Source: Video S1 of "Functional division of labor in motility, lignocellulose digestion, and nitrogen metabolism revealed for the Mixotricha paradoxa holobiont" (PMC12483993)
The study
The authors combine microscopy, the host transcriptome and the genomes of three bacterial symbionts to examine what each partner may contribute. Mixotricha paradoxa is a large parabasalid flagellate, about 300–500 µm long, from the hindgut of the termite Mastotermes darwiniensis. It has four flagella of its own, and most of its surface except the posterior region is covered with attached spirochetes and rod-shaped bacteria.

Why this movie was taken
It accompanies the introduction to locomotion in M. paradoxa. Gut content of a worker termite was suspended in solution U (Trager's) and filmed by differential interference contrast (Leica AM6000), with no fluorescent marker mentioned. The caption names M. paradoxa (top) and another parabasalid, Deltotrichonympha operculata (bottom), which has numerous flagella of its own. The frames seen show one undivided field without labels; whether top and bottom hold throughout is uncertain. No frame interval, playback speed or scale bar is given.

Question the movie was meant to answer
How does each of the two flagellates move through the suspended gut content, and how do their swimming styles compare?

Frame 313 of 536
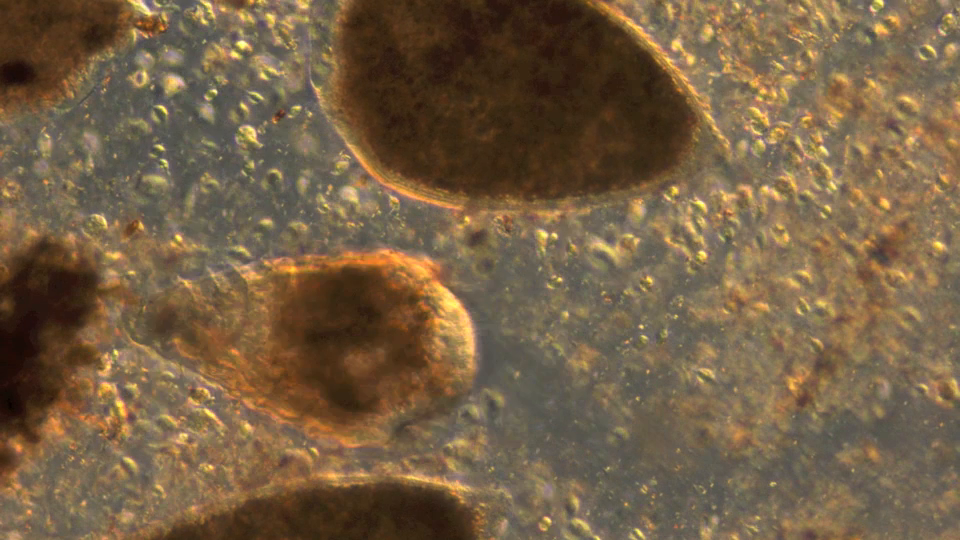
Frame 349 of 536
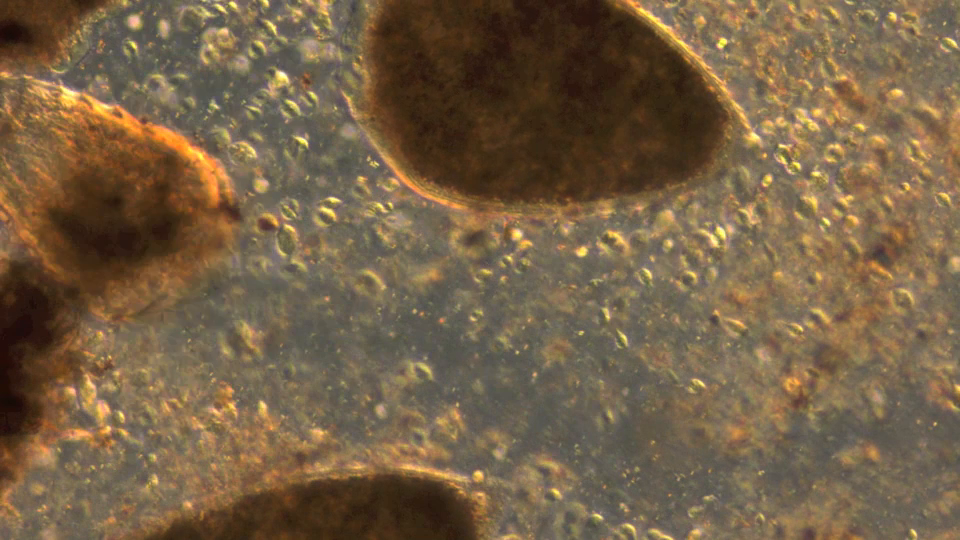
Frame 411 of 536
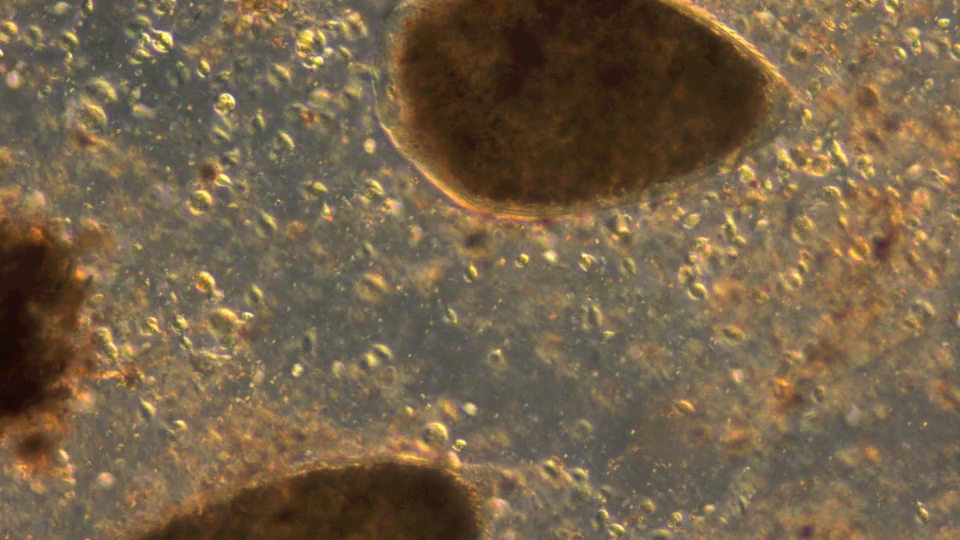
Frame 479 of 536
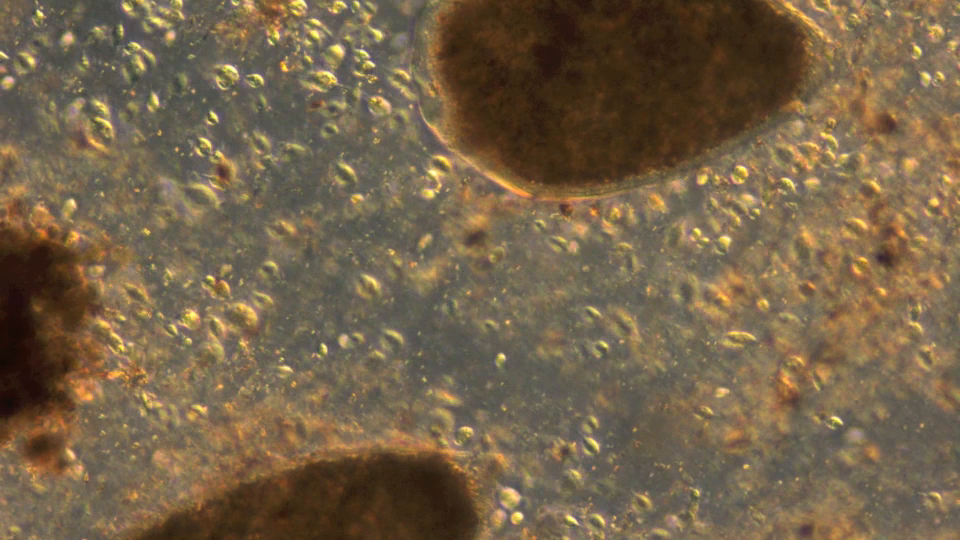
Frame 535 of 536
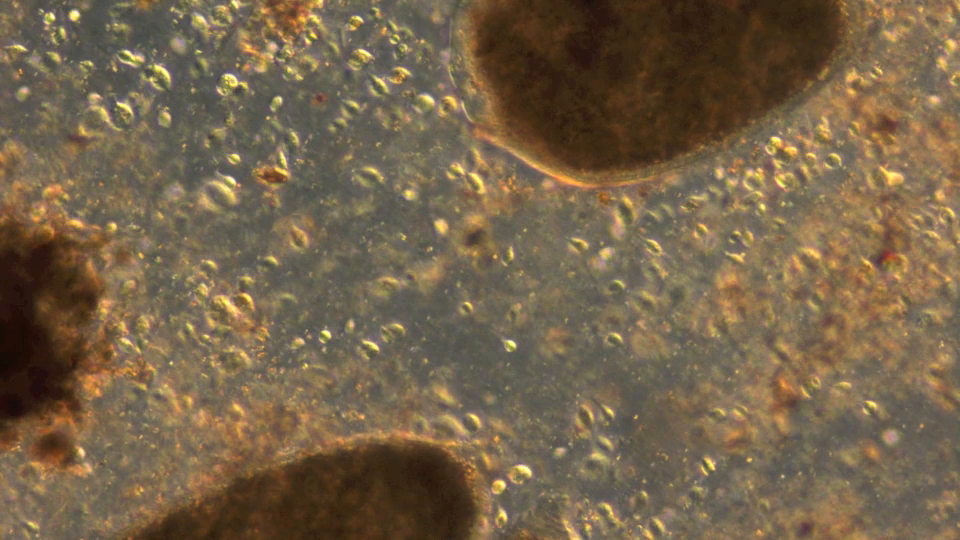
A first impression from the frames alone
The rear notch develops from a pre-existing lip, apparently at the edge of the coat. In frames: the thick flank edge ends at the rear in a free-looking corner by about 349-397. A thin line enclosing a pale lens continues from that corner by 411-428. The corner can be followed through 443-489 and becomes the sharp notch of 504-535, where the dark contents come close to the margin. Established: the Mixotricha posterior lacks the attached bacteria. Inference: the fold lies at a mechanical boundary between a cortex stiffened by attached bacteria and a soft bare cortex, so the symbiont carpet may set where the cell can deform. The notes treated the notch as a new event on the smooth rear. Its continuity with an older corner suggests a fixed anatomical edge, deepened by folding or brought into profile by rolling.

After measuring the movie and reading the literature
A rear notch opens beside an old corner
In one filmed giant cell coated with bacteria, a notch near the rear appears at an old dim break in the bright edge, in front of the corner the first reader thought it grew from; whether the cell folded or drifting debris made it is not settled.

What cannot be tested comes first. Nothing in this movie marks bacteria, membrane or depth, so the idea that the bacterial coat sets where the cell can bend is untested. The record is one event in one cell, unfinished when the file ends.

Mixotricha is covered by bacteria except at its rear. The first reader proposed that a notch at the rear margin grew out of an older free corner, taken as the edge of the coat. I held the cell still by tracking its dark interior. The corner is real and old, at one place from about frame 152 to 506 by eye. The darkening at the notch is also real: 25 of 25 sampled frames from 468 to 516 are darker than any of 95 control frames.

They are separate features until late. A bright stretch of edge lies between them in 39 of 42 sampled frames from 440 to 522. The notch opens roughly 30-50 pixels forward of the corner, in a stretch that was already dim in 100 of 100 sampled frames from 240 to 438 and has a dark streak inside it from at least 152-184. So an older structure does foreshadow the notch, but not the one named. In the last frames, 524-536, the separation is kept in only 1 of 7 as an orange bridge reaches the old corner.

The cause is open. The dark zone moves rearward on the cell at 0.49 pixels per frame; debris outside would slide rearward at 0.17-0.42, and particles lie at the mouth. This went against my preferred reading, and I lowered it. For deformation stand the age of the crease and the reshaped pale rim. Whole-cell rolling is less likely, since the interior stays correlated at 0.84 over 78 frames, but a small roll is not excluded.

The coat edge cannot be placed. The corner resembles the projecting boundary in Figure S1B. Video S2 shows the bright cell-edge line and the spirochete fringe as separate layers, so edge brightness does not map bacteria. Neither Video S2 nor the second ovoid repeats the notch.

The source paper does not describe the notch in what I opened, but proposes wood uptake at the bare rear; posterior phagocytosis is also raised for Trichonympha. My commitment, an inference, is local deformation at a standing crease, about 45%, with debris at 35%. Interest is modest.

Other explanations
1. Debris touching or overlapping the edge while the cell slides past; about 35%. For: debris moving at the measured lab velocity (0.41,-0.09) px/frame would slide rearward along this margin at 0.17-0.42 px/frame, close to the 0.49 measured for the dark zone; in the lab the dark zone moves (0.37,-0.41), local debris has median (0.5,-0.25) with a very wide spread of -0.5 to 1.5 and -1.0 to 1.0, and cell material moves (0.77,-0.15); particles and a strand lie at the mouth. Against: the site was already dim and creased more than 200 frames earlier; the pale inner rim is reshaped. The dark-zone track is confined to a band inside the margin, so it cannot tell the two apart.
2. Slow rolling or refocusing of an oblique groove; about 15%. For: the crease is old. Against: the interior stays correlated at 0.84 over 78 frames; a small roll is not excluded, and no known roll was available to calibrate this test.
3. The corner itself deepens into the notch; under 5%. Against: both are separable in 39 of 42 sampled frames from 440-522.
4. A boundary between stiff coated and soft bare cortex as a contributing cause, overlapping the best explanation: at most 10%, untested.

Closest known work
Nearest: PMC12483993, the source (opened, passages and figures): same species and movie; it has the coat boundary and the proposal of posterior wood uptake. Left as new: only that one live cell shows a standing dim crease near the rear with a notch opening there.
PMC12887300 (opened, passages): in Trichonympha, anterior restriction of ectosymbionts may reflect higher phagocytotic activity in the posterior; different host, no notch or mechanics.
PMC2717939 (opened, passages): ectosymbiont phylogeny including Mixotricha; nothing on shape found.
Eight searches gave no paper on live rear folding in Mixotricha. The classical ultrastructure papers were not found there and not read, so absence from print is not shown.

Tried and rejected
A weighted-centroid track of the dark zone over 446-512 failed (0.20 px/frame forward, r = 0.30), the opposite sign to the track I use; early frames pick up a second dip near s 50. The argmin track restricted to 462-516 gives r = -0.97. The edge-brightness minimum jumps between s 68 and 87 after 480 and is not a reliable notch track. Shimmer as a readout of spirochetes: the bright edge on both sides shimmers somewhat more than the gap, but this follows contrast and registration jitter, so it cannot map the coat. Local debris flow is too scattered to decide. No conversion to micrometres.

